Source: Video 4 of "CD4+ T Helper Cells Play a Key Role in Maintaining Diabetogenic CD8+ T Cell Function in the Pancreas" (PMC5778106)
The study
The authors use intravital two-photon microscopy of the surgically exteriorized pancreas in anaesthetised mice to study how islet antigen-specific CD8+ and CD4+ T cells behave during the onset of autoimmune diabetes. Host mice express influenza hemagglutinin (HA) and mCherry in beta cells. They are sublethally irradiated, then given equal numbers of HA-specific clone 4 CD8+ and HNT CD4+ T cells.

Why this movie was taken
It is part of the basic description of the T cells in the infiltrated pancreas, 8 days after transfer and without antibody treatment. Green is GFP, marking clone 4 CD8+ T cells; blue is CFP, marking HNT CD4+ T cells. The beta cell mCherry channel is not listed for this movie. It is a single panel; the white circle marks a CD8+ T cell chosen by the authors. The image is 150 × 150 µm, a projection of 100 µm in depth. Total elapsed time is 22.5 min, played at 7 frames/s; stacks in the study were taken every 30 s to 1 min. No clock is visible in the frames supplied.

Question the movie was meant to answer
What does the circled CD8+ T cell do in the pancreas during the recording?

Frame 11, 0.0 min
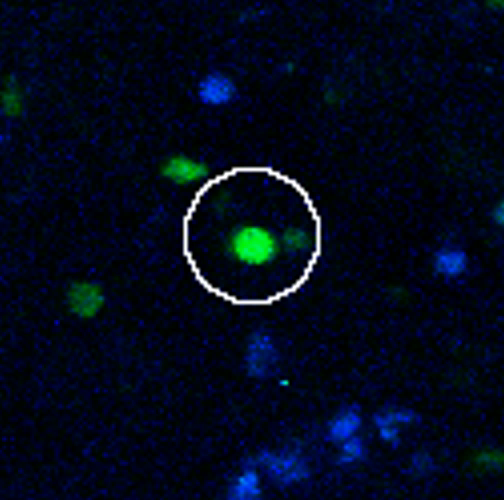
Effector T cells are infiltrating a pancreas whose beta cells make HA, which serves as the target autoantigen. Clone 4 CD8+ T cells (GFP) recognise HA peptide on MHC class I and can kill beta cells directly. HNT CD4+ T cells (CFP) see HA on MHC class II, mostly on antigen-presenting cells, and support the attack with cytokines. From other work, such cells are primed and divide in the pancreatic lymph node, and sublethal irradiation favours their expansion. In tissue they alternate between crawling, with an elongated, polarised body, and stopping, often rounded, where they meet antigen. The recording asks which of these, or what else, the chosen CD8+ cell does.

By day 8 both populations are present: scattered CD8+ cells, single CD4+ cells, and a looser group of CD4+ cells some distance away. The CD8+ neighbour is elongated, a shape that suits crawling. The circled cell is round to slightly oval, bright and about 11-12 µm across, large for a T cell, which fits an activated blast. It shows no leading edge, so it may be arrested on antigen, rounding up for mitosis, or, less likely, dying; one frame cannot decide. A dimmer cell beside it may lie at another depth, since 100 µm is projected, so contact is unproven.

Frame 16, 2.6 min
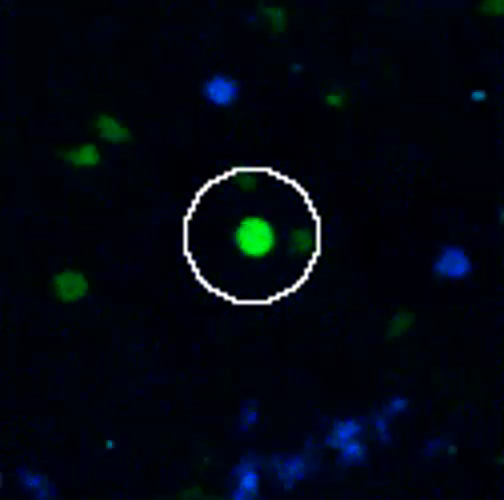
The circled CD8+ cell stays arrested while other T cells around it patrol, so its immobility is its own state and not a tissue-wide halt. It shifts only about 2 µm and settles from slightly oval to an almost perfect sphere, with no leading edge or tail. Two nearby CD8+ cells crawl some 25 µm each, roughly 10 µm/min, bending and stretching as they converge. That is fast amoeboid motility, powered by actin at the front and myosin contraction behind. One CD4+ cell elongates and moves toward the CD4+ group, while other CD4+ cells move little and a second round CD8+ cell drifts slowly, about 6 µm.

Uniform, smooth rounding suits a cell entering mitosis, when cortical tension rises and adhesions loosen. A T cell held on antigen can also be round, though it often flattens or probes its target, so arrest remains possible. Death looks less likely: GFP stays bright, without blebs or fragments. The dimmer neighbour stays close but separate, giving no sign of engagement.

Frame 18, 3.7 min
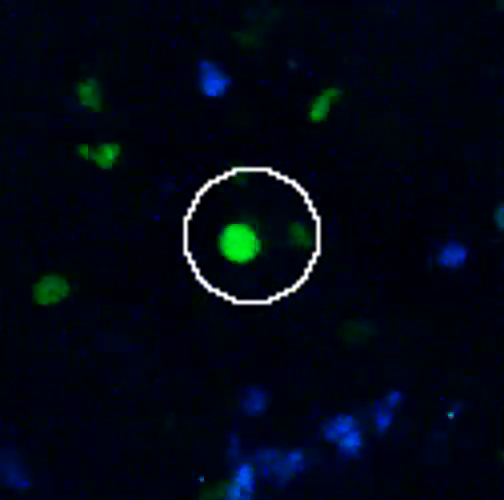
The circled CD8+ cell still shows no sign of crawling. It stays a smooth, bright sphere about 12 µm across, without a protrusion, furrow or fragments. Its apparent 5 µm shift comes in the last step only, and the other round CD8+ cell shifts similarly in the same direction. Both were probably carried by tissue movement, perhaps at one depth, since several other cells did not follow. The wider gap to its dim neighbour is therefore weak evidence of separation. Premitotic rounding and antigen-held arrest both remain open.

The two CD8+ cells that had converged now part after only a brief proximity, which suggests passing rather than stable engagement. One covers about 12 µm, roughly 11 µm/min; the other draws out a rear tail and then becomes compact and lobed, as expected if its rear retracts while its front reorganises. A single CD4+ cell changes from round to teardrop-shaped, probably beginning to polarise, while the CD4+ group largely holds its place.

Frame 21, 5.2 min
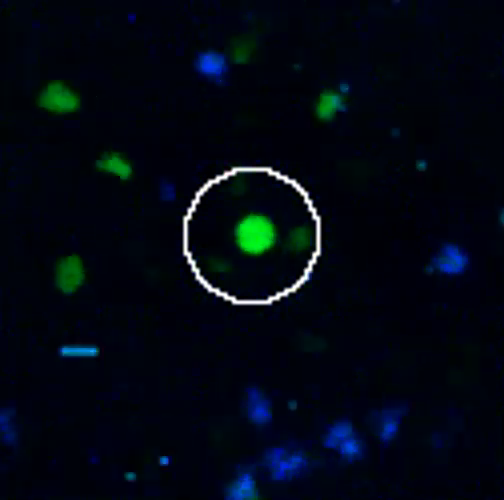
The circled CD8+ cell remains arrested and rounded, now for more than 5 min. Its apparent 5 µm displacement reverses in a single step, and the other round CD8+ cell jumps the same way. This supports the earlier reading that tissue movement carried both cells, with neither crawling. The dim neighbour barely shifts, so it probably lies at a different depth and is not a bound target. The circled cell stays a smooth, bright sphere about 12 µm across while the other round cell becomes oval. Sustained high cortical tension, as in mitotic rounding, would explain this, but there is no furrow and antigen-held arrest is still possible.

The two CD8+ cells that met keep separating, from about 18 to 26 µm; one pulls in its trailing lobe, as its rear retracts. Another CD8+ cell pinches into a dumbbell, then becomes compact again with little net travel. That is probably crawling-type contraction or squeezing through a gap, since no separate daughters appear. The CD4+ group largely holds its place.

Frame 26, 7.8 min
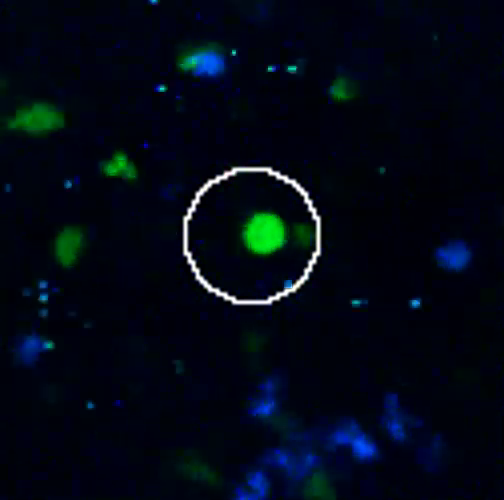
The circled CD8+ cell is still arrested, now for nearly 8 min, so this is no brief pause. It remains a bright, smooth sphere about 12-13 µm across, and its position jitters back and forth by about 3 µm. The gap to its dim neighbour narrows, but no contact patch or deformation shows. Persistent, smooth rounding fits a cell approaching or in mitosis, when cortical tension stays high, but without visible chromosomes or a furrow, antigen-held arrest remains possible.

Around it, motility continues. A dim CD8+ cell crawls about 16 µm across a nearly stationary CD4+ cell, from one side to the other. Their overlapping signals could mean brief contact or passage at different depths. A CD4+ cell crawls about 20 µm in from the edge, while one CD8+ cell leaves and another enters. The often-pinching CD8+ cell becomes three-lobed without travelling, probably probing or turning. Dim CD8+ cells also appear near the CD4+ group, some of whose members stretch.

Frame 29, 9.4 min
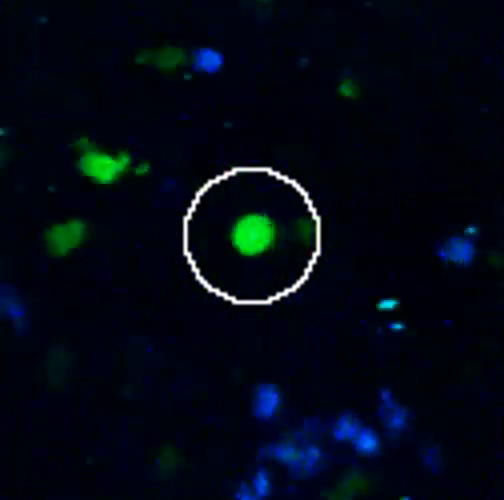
The circled CD8+ cell holds its rounded, arrested state past 9 min: it remains a bright, smooth sphere about 12 µm across, with only 3 µm of jitter and no furrow. The other initially round CD8+ cell becomes angular, so rounding is not shared. Mitotic rounding still fits well, but antigen-held arrest is not excluded.

The three-lobed CD8+ cell now comes apart into small bodies that barely travel, with one clearly detached. Apoptotic fragmentation is therefore a serious possibility, and my earlier reading of its pinching as crawling or probing looks less secure; thin, dim bridges could still link the pieces. Another CD8+ cell crawls about 25 µm, near 15 µm/min, sending out several protrusions, until its signal merges with two of the lobes. This may be contact or overlap in depth; uptake cannot be claimed.

The dim CD8+ cell separates from the CD4+ cell trailing a tail, so any contact was brief. One CD4+ cell elongates and crawls about 13 µm toward the edge, while the CD4+ group largely stays put.

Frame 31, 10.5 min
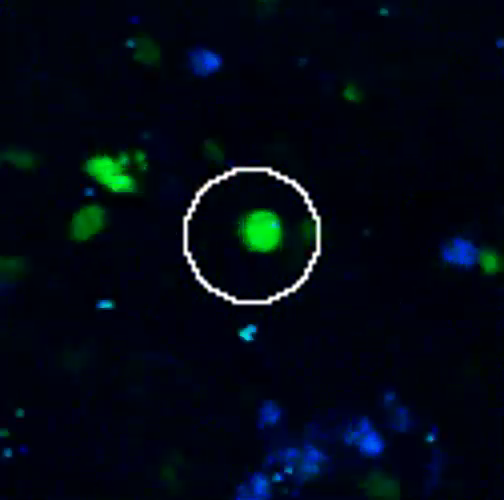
The circled CD8+ cell remains arrested and rounded past 10 min, with no furrow or blebs. It is still about 12 µm across and shifts only some 3 µm, in the last step. The other formerly round CD8+ cell shifts about 6 µm roughly the same way, so tissue movement may account for part of both. Preparation for mitosis and antigen-held arrest both remain possible.

The small CD8+ fragments now form a cluster of puncta beside a bright body that forks and then becomes two-lobed. More fragments strengthen the case for apoptosis, although the reshaping body may be the live crawler that arrived earlier, lingering there; projection cannot separate them.

At the far side, a CD8+ cell brightens beside a CD4+ cell until their edges meet, probably by moving into better view; physical contact is unproven. The dim CD8+ cell continues away from its CD4+ neighbour and compacts. Its earlier thin extension pointed this way, so it was probably a leading protrusion, not a tail.

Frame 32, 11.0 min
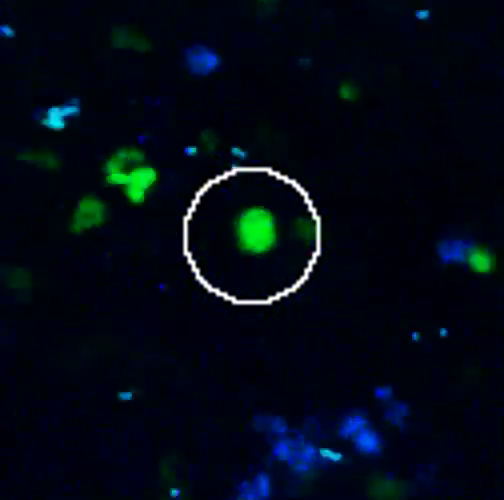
The circled CD8+ cell remains arrested at 11 min but is now slightly oval, about 10.5 by 13 µm instead of nearly spherical. Mitotic cells lengthen as anaphase begins, so this could be the first hint of division. The change is only 1-2 µm, though, the cell began the recording slightly oval too, and no furrow shows. Its 1.5 µm shift matches that of several neighbours, so tissue movement probably carried it.

The fragmenting CD8+ cluster now looks like two bodies: a bright, forked one, displaced about 7 µm against the tissue shift, and a dimmer arc where the puncta lay. The forked body is probably a live, protruding cell, perhaps the earlier crawler. With the puncta now forming a more continuous arc, my case for apoptosis weakens: some "fragments" may have been lobes of a contorted cell.

At the far side, the CD8+ cell brightens and now slightly overlaps its CD4+ neighbour, as expected for contact, though depth overlap remains possible. Two dim CD8+ cells crawl roughly 6 µm.

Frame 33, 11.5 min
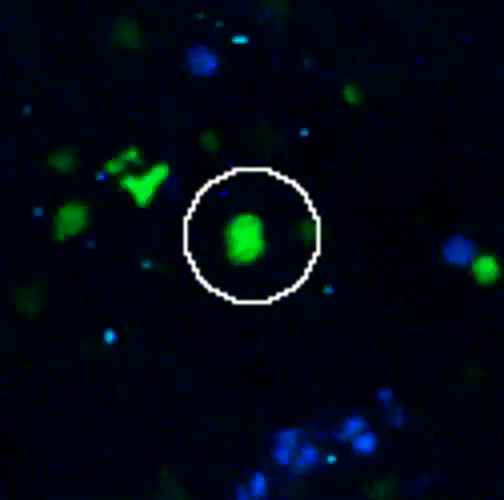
The circled CD8+ cell is probably entering anaphase: it has lengthened further along the same axis, to about 10 by 14 µm, and a faint waist now shows at mid-length. Known mitotic cells soften at their poles and elongate while an actomyosin ring forms and tightens at the equator (PMC7423972). The repeated lengthening strengthens division over antigen-held arrest, but the waist is shallow and no chromosomes are labelled, so a furrow is not yet certain. The cell also shifts about 4 µm without any leading edge. The formerly round CD8+ cell makes a similar 6 µm step in the same direction, so tissue movement probably carried both, as in the earlier jumps the two shared.

The forked CD8+ body now stands apart as a sharp three-armed cell, its longest arm pointing away from the dimmer lobes, as expected of a live crawler choosing a direction. The dim arc has shrunk to two lobes, so apoptosis of that second cell remains open.

At the far side, the CD8+ cell becomes rounder and no longer overlaps its CD4+ neighbour, so stable engagement looks less likely.

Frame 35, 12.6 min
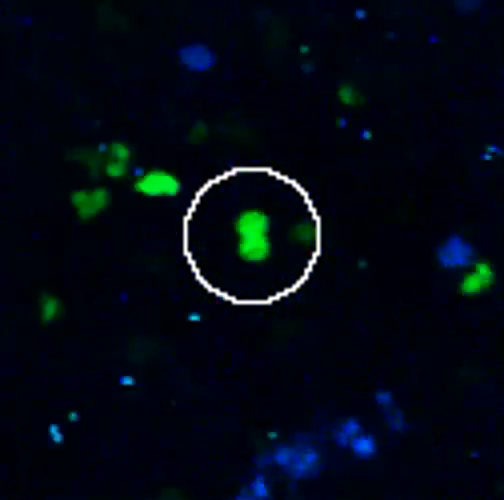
The circled CD8+ cell is now in cytokinesis. Its faint waist has deepened in step over about a minute into a cleft on both sides, leaving two near-equal lobes. The waist narrows from roughly 9.5 to 7 µm while total length stays near 14 µm, as expected when a contractile actomyosin ring tightens midway between separating chromosome sets. Symmetry, a fixed axis and the long rounded phase beforehand make antigen-held arrest a poor explanation and point to mitotic rounding instead. The lobes are still joined, so division is incomplete. An effector cell dividing here would add to the infiltrate locally, beyond recruitment from the lymph node.

The three-armed CD8+ cell pulls its arms into a compact body and then elongates toward the circled cell, as a crawler resolving competing fronts would. The formerly round CD8+ cell becomes lobed; it also shifts about 7 µm, but largely in one step shared with the circled cell, so tissue movement accounts for part of that. The far CD8+ cell also turns two-lobed beside its CD4+ neighbour, but abruptly and unevenly, so probably by reshaping rather than dividing. The CD4+ group stays put.

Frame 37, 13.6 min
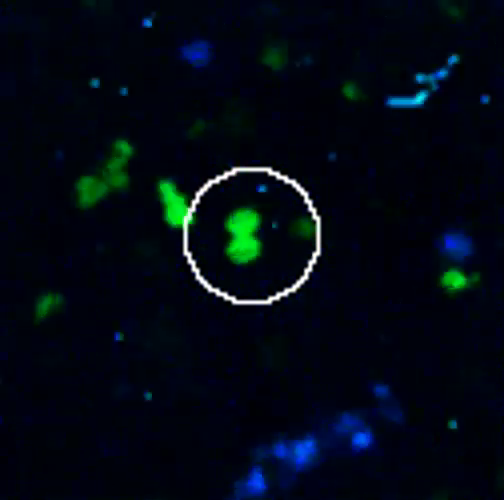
The circled CD8+ cell continues cytokinesis, its contractile ring probably still closing. The waist narrows from about 7 to 6 µm while the cell lengthens to roughly 15-16 µm, and the two near-equal lobes round up, each about 9 µm wide. Steady ingression at a fixed equator strengthens the case for division. A bridge still joins the prospective daughters, so separation is not complete. The pair also shifts about 3 µm together, without either half crawling.

The nearby bright CD8+ crawler bends and turns, then forms a broad end nearer the dividing cell and a narrow rear, advancing about 8 µm. It remains some 10 µm away, so no contact is evident, and its turn may be chance. The far CD8+ cell moves about 6 µm past its CD4+ neighbour as a compact body with a thin trailing process; this supports reshaping for crawling, not division. The two dimmer lobed CD8+ bodies now touch or overlap in projection, leaving apoptosis unresolved. The CD4+ group stays put.

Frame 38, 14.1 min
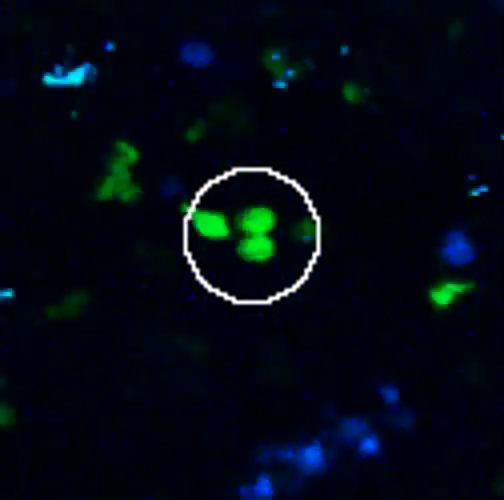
The circled CD8+ cell is nearing the end of cytokinesis, with its contractile ring probably closing the cleft to a narrow bridge. The waist has thinned from about 6 to 4-5 µm and its GFP has dimmed, while the two near-equal daughters bulge sideways to about 10 by 8 µm. Some cytoplasm still appears to link them, so abscission is not shown. The pair shifts about 4 µm without a leading edge; the CD4+ group moves some 3 µm in roughly the same direction, so tissue drift probably contributes.

The bright CD8+ crawler accelerates to about 13 µm in half a minute, with a broad body in front and a thin tail behind, and stops some 2 µm short of the daughters. Contact is still unproven.

The formerly round CD8+ cell has moved onto the small lobed CD8+ body, and together they make one branched outline. This overlap hides the lobed cell and says nothing about whether it is dying. The far CD8+ cell moves about 5 µm further from its CD4+ neighbour, trailing its process.

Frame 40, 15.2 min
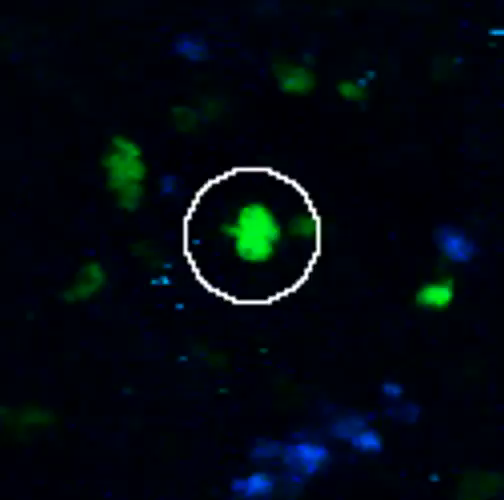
The dividing CD8+ cell is still in late cytokinesis when the bright CD8+ crawler reaches the daughters and passes over, under or between them. The daughters first become rounder, each about 9 µm across, while the crawler stretches to bring its front against or across the lower one. Half a minute later its body no longer appears separately: its GFP fills the cleft, the combined shape bulges on the far side, and a thin process, probably its tail, still trails on the near side. The refilled waist is therefore better explained by overlap than by furrow regression. Overlap also hides the bridge, so abscission cannot be judged, and contact remains likely but unproven.

The single CD4+ cell beyond the daughters, compact and nearly stationary since the start, lengthens from about 11 by 10 to 12 by 8 µm. It may be starting to polarise or to divide.

The overlapping dim CD8+ cells form a ragged mass about 22 µm long, with no new detached pieces. The far CD8+ cell withdraws its trailing process and compacts. Another dim CD8+ cell crawls about 9 µm, while the CD4+ group holds its place.

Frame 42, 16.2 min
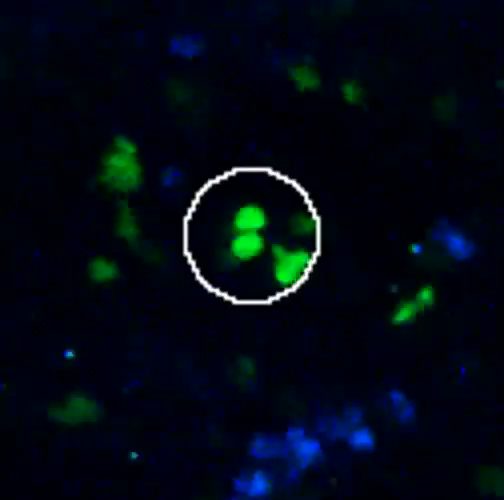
The crawling CD8+ cell has passed the dividing cell, and the cleft between the daughters is visible again. The crawler emerges on the far side still linked to the cleft by a thin process, then pulls clear, covering about 15 µm in a minute with a broad front and a tapering tail. Its encounter was therefore brief, and passage above or below the daughters remains possible. This confirms that overlap, not furrow regression, refilled the waist. The daughters stay rounded and equal in projected area, with centres nearly 8 µm apart. Only a narrow, dim zone joins them, probably a thin cytoplasmic bridge or blur between touching cells, so cytokinesis is nearly complete but abscission is unproven.

The single CD4+ cell keeps lengthening along one axis, to about 14 by 7 µm, and begins to narrow at mid-length, with one half brighter than the other. Division is now a real possibility, though polarisation or a second cell emerging from beneath could look alike.

The far CD8+ cell extends a dim lobe away from its CD4+ neighbour; that lobe then swells and brightens, as expected when cell contents flow into a new front. A dim, elongated CD8+ cell leaves the ragged mass, so at least part of that mass was overlapping cells.

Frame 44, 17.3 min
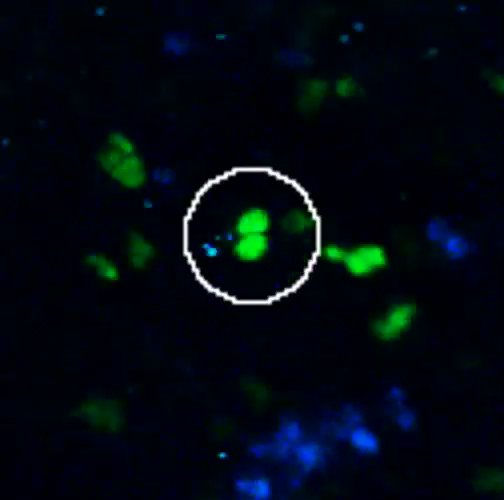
The two daughters remain paired after furrowing, with neither crawling away. Their centres draw slightly closer, from about 8 to 7 µm, and the cleft becomes a thin dark line between broad, flattened faces. That suits daughters relaxing against each other as mitotic cortical tension falls, though a tilt of the pair could look similar. The cleft stays distinct, so they are not re-fusing, but a remaining bridge cannot be seen or excluded. In cultured human cells the cutting machinery gathers at the bridge for about an hour before abscission (PMC4312039).

A CD4+ cell is probably dividing too. The single CD4+ cell beyond the daughters now shows two bodies, each about 7 µm wide, with CFP dipping to under half of its peak between them. Their summed CFP matches that of the single cell before, and no other CD4+ cell was seen arriving, which favours division over a newcomer. Cells overlapping in depth are not excluded.

The CD8+ crawler leaves quickly, covering about 21 µm in a minute with a broad front and a knobbed rear process, probably a uropod. Its departure shows that any contact was transient. The far CD8+ cell draws its two lobes into one body and moves about 7 µm further off, as expected of reshaping for migration. The dim elongated CD8+ cell moves about 9 µm away from the former ragged mass. The CD4+ group stays put.

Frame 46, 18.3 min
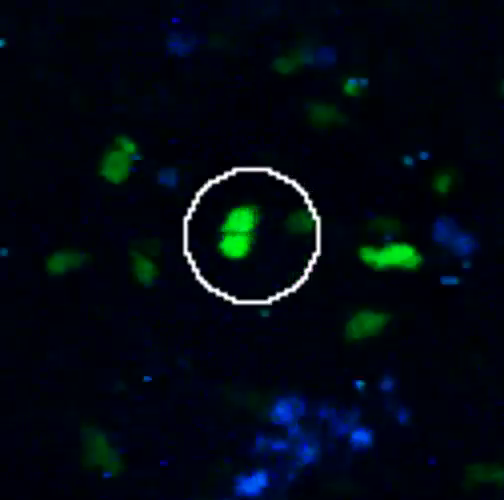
The two daughters remain paired about 2 min after the crawler cleared their cleft, and neither polarises convincingly or crawls away. Their centres stay 7-8 µm apart across the same thin, dark interface, so the furrow is stable, but this resolution cannot show whether a fine bridge persists. The pair shifts some 4 µm as a unit in the last half minute. The upper daughter also looks more slanted, but with jagged edges that suggest movement during scanning, so this is not good evidence of a new leading edge.

The bright CD8+ crawler slows to about 10 µm in a minute. It briefly sends a lobe sideways while its rear knob dims, then abandons that front and stretches to roughly 19 µm toward the two paired CD4+ bodies, stopping a few micrometres short. Such turning is typical of amoeboid cells with competing actin fronts; attraction to the CD4+ cells is not shown. The far CD8+ cell continues about 8 µm away from them, and a smaller CD8+ cell crawls about 12 µm. The CD4+ group stays together.

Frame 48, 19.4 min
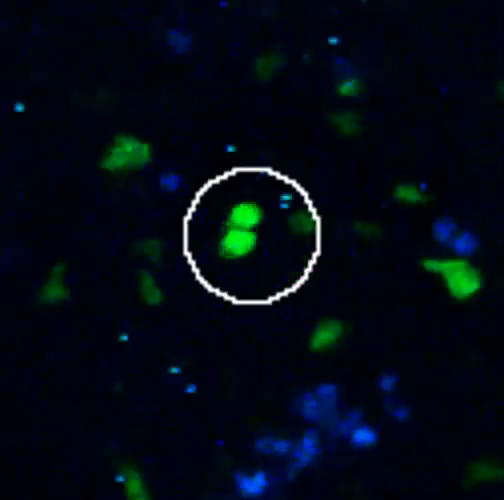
The two daughters stay paired with a stable furrow, more than 3 min after the cleft came back into view. The dark line between them now looks a little wider and both inner faces are rounder, while their centres remain about 8 µm apart. That could be the start of separation, but the change is close to the blur limit, and neither daughter has made a front or crawled off. A fine cytoplasmic bridge may persist.

The bright CD8+ crawler does not stop at the two CD4+ cells. Its broad front comes up against one of them, or overlaps it in depth, then turns away within half a minute, its tail dragging behind; it covers about 20 µm in all. Any contact was too brief to suggest arrest there. Another CD8+ cell sends out a dim lobe about 10 µm ahead, then its whole body flows into it, again front-first amoeboid crawling. One member of the CD4+ group shifts or reshapes by several micrometres, while most of the others stay put.

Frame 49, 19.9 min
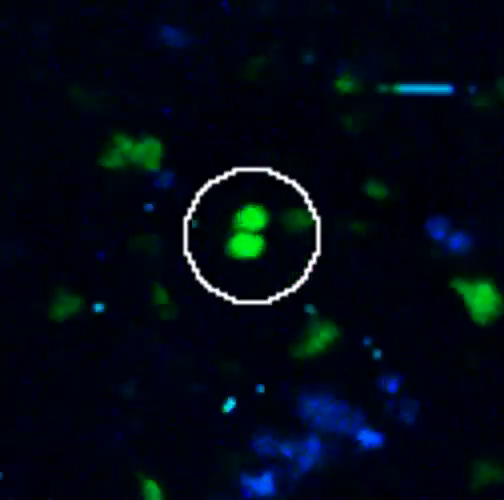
The two daughters stay paired and unpolarised, with no sign yet that either has resumed crawling. They shift about 2 µm together, their centres still some 8 µm apart. Both outlines remain round and their inner faces curve away from each other at the cleft edges, but the spacing has not grown. This gives no further support to my suggestion at 19.4 min that separation might be starting; a fine bridge or simple adhesion could still hold them.

The bright CD8+ crawler moves about 9 µm further from the two CD4+ cells and opens a clear gap. Its long tail shortens as the body advances, as expected when myosin contraction retracts the rear. A dimmer CD8+ cell crawls about 10 µm toward the daughters, probably by chance. The large CD8+ cell beside a lone CD4+ cell becomes two-lobed within half a minute; without prior rounding, reshaping or overlap with another cell is likelier than division. The CD4+ group largely stays put.

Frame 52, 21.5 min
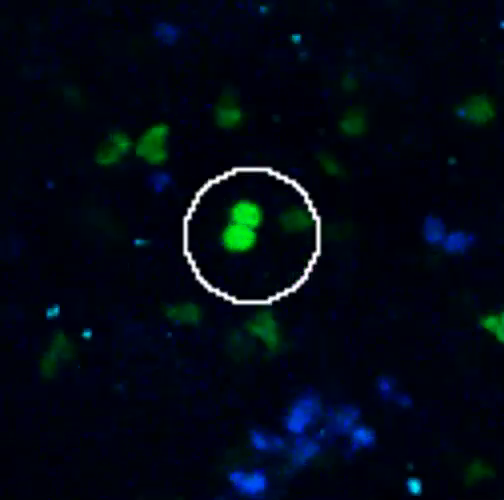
The two daughters remain a resting pair, still without a front or independent crawling more than 9 min after furrowing became visible. They shift about 2 µm together, and their centres draw slightly closer, from about 8 to 7 µm across a thinner cleft. This counts further against the separation I suggested at 19.4 min. They are probably relaxing against each other, held by adhesion or a fine bridge, though a slight tilt could look the same.

The two lobes beside the lone CD4+ cell open into two CD8+ bodies, their centres about 12 µm apart with a lasting gap, so they were two overlapping cells. One is large and angular. The other is small and two-lobed and sits within a few micrometres of the small cell that came apart near 9 min, so it is probably the same cell, arrested there since. It has neither scattered nor resumed crawling, so a dying cell and a contorted, stalled one both remain possible.

The CD8+ cell below the daughters crawls about 16 µm, near 10 µm/min, briefly becoming two-lobed on the way. The bright crawler partly leaves the field. Within the CD4+ group, a diffuse patch resolves into two bodies, but the group stays in place.

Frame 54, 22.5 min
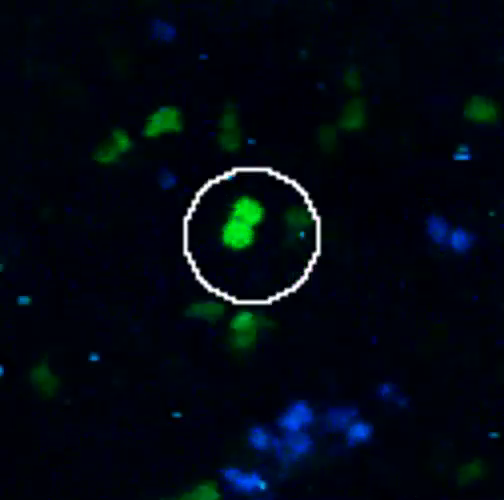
The circled CD8+ T cell ends the recording as two unpolarised, near-equal daughters that are still paired. Their centres stay about 7 µm apart and the cleft persists, blurring briefly with jagged edges that suggest tissue motion and not re-fusion. Neither has rebuilt a crawling front about 10 min after furrowing began, so abscission may still be pending, or adhesion may hold them. Taken together, about 11 min of rounded arrest, then elongation and symmetric furrowing show an infiltrating CD8+ cell dividing within the pancreas, which could expand the effector pool locally. The movie does not show whether beta-cell antigen drove this. The two CD4+ bodies that probably came from one division also remain paired.

Near the lone CD4+ cell, the angular CD8+ body crawls about 7 µm away from the small lobed one, which stays where it was, supporting two independent cells. The CD8+ cell below the daughters advances about 6 µm further, leaving a thin process behind, as a dim neighbour approaches by about 7 µm. The bright crawler has left, and another CD8+ cell enters beside the CD4+ group, where one member elongates while the rest stay put.

